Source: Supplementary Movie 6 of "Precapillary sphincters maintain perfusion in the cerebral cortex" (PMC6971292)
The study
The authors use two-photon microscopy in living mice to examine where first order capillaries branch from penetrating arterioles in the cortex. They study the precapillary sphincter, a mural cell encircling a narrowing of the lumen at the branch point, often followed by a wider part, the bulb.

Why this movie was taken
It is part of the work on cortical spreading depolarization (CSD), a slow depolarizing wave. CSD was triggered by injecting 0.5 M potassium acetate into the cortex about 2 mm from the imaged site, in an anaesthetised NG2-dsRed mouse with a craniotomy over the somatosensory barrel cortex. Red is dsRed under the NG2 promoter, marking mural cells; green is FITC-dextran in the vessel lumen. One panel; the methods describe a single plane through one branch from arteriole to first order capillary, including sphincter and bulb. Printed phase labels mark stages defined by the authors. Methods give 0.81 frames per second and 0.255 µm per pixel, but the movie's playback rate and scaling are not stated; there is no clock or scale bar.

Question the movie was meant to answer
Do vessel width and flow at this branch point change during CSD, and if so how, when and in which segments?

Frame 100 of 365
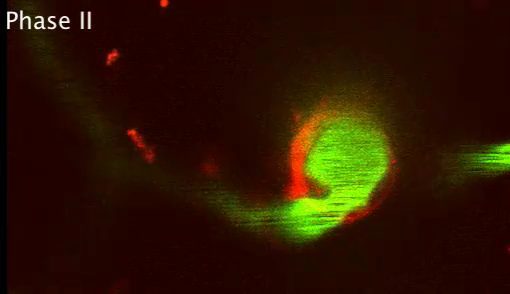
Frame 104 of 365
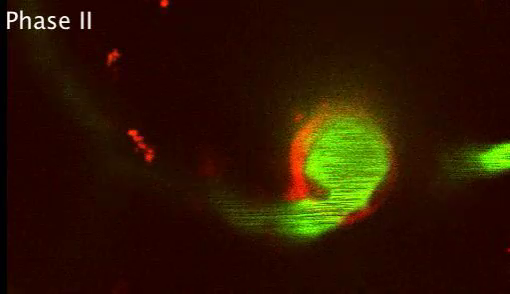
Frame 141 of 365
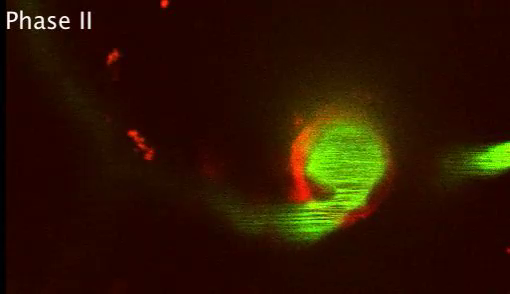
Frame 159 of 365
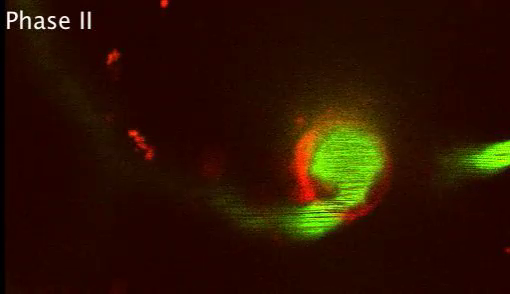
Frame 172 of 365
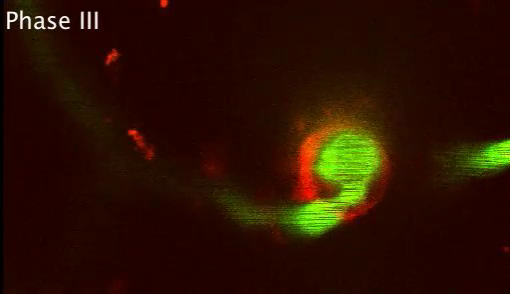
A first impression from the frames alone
The sphincter regains tone before its parent arteriole. Frames: the neck peaks near 97 and is clearly slimmer by 141-146, while the arteriole is still close to its maximum; the arteriole narrows mainly from 157 to 172. In my earlier measurements the neck lost half its dilation about a dozen frames before the arteriole. Inference: an earlier calcium rise, a different receptor set, or faster clearance of a dilator at the sphincter cell could cause it. A falling transmural pressure in the neck could add a passive part. An inlet that closes first would limit the capillary's share while the arteriole is still wide.

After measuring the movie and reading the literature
Capillary inlet narrows before its parent arteriole
In one mouse brain branch filmed after a spreading depolarization wave, the capillary inlet and the bulb beyond it narrowed roughly 15 to 30 seconds before the parent arteriole did, a sequence the paper already plots for this same branch but does not discuss.

Spreading depolarization makes cortical vessels narrow, widen, then narrow for a long time. The first reader noted that the neck of this branch, beside the presumed sphincter cell, leaves the wide phase before the arteriole. That is confirmed, for one branch in one event. Two things count against a wider claim: the order is reversed in the only other usable movie, and the cause cannot be tested in these data.

I traced the neck as the lumen's bottleneck and the arteriole as an inscribed circle. At frame 141 the neck had lost about half its dilation and the arteriole kept about 85%. Half-recovery came at frames 140-143 against 159-160, a median lag of 17-20 frames at three of three thresholds, with ranges above zero; a second neck measure gave 13-31. At about 1.1 s per frame, inferred from phase II length, this is about 20 s. The neck did not widen early; by one measure it widened slightly late.

Red puncta mark the focal plane. They change near frames 75-100 and after about 165 but hold steady over 105-157, when most of the neck's fall occurs. Drift and repeated frames cannot make a lag within an image. A tilt of the branch alone would need a depth stack to exclude.

What does it mean? The notch beside the red cell advances first while the arteriole walls barely move, which suits contraction there and argues against pulling by the arteriole. But the bulb narrows as early or earlier, so nothing singles out the sphincter. Nor is it the whole capillary: beyond the bulb the first-order capillary recovers with the arteriole, not before it, in this dim part of the image, unlike its trace in Fig. 6c. Tone, calcium and pressure were not measured, and the authors accept that a passive share is possible.

After whisker stimulation the arteriole falls about 6 frames before the neck at two of three thresholds, and Fig. 3c also shows the arteriole starting down first. An early return is therefore not a fixed property of sphincters.

The sequence is already in print. Fig. 6a is this branch, and Fig. 6c shows the sphincter half-recovering about 12 s, and crossing baseline about 16 s, before the arteriole, by eye. The passages I read give extremes and resistance, not recovery order, and the supplements add nothing on CSD timing. Khennouf 2018 could not be reached. The observation is sound, plotted and unremarked; its use is as a prompt to measure recovery order in the authors' other CSD mice.

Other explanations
1. Passive narrowing from lower transmural pressure in neck and bulb. For: both fall together; faster flow through a wide inlet, or wider vessels downstream, could lower their pressure; the authors concede a passive share. Against: the PA stays wide over 105-141 and the change starts at the cell-side notch. Not testable here. About 25%.
2. The whole first-order capillary recovers early. For: Fig. 6c has bulb and first capillary descending early. Against: in my five positions the capillary beyond the bulb does not lead, though it is dim and partly out of focus. About 15%.
3. Out-of-plane geometry in a single plane. For: focus moves near 75-100 and after 165. Against: focus markers steady through 105-157. A local shift of the branch cannot be excluded without a stack. About 10%.
4. Threshold effect on a small segment. Against: all three thresholds and local half-maxima agree. About 3%.
5. Pull by the PA wall. Against: PA keeps 0.96 of its dilation at frame 125 while the neck keeps 0.69. About 3% as main cause.
Rivals 3 and 4 concern whether the lag is real; the others concern cause, and can combine.

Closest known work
PMC6971292 (opened; source paper) is nearest: same branch, same order already drawn in Fig. 6c. What is left is a number with a range, the focus check, and the notch-side movement; not a new phenomenon.
PMC12634987 (opened by keyword only): brain sphincters in blood-pressure surges; no match for spreading depolarization or the timing words.
PMC8037646 (not opened; abstract opening only): arteriole diameter and astrocyte calcium after spreading depolarization.
PMC8270975 (not opened; abstract opening only): timing along vascular arbors, whisker stimulation.
Khennouf et al., Brain 2018, cited in the review file for capillary constriction in CSD, did not come up in searches, so it is untested.

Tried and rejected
Neck line placed as in Fig. 6a: ran into the arteriole at peak dilation, false late peak and sudden drop. Vertical PA line: clipped by the neck opening. Neck tip chord late in the movie: tip jumps to another edge, which also distorts that measure's phase III level. First version of my reading, recovery running back from capillary to arteriole: dropped because the first-order capillary does not lead. Movie 3 first pass was noisy and was repeated with three thresholds. Capillary share of flow: not measured.

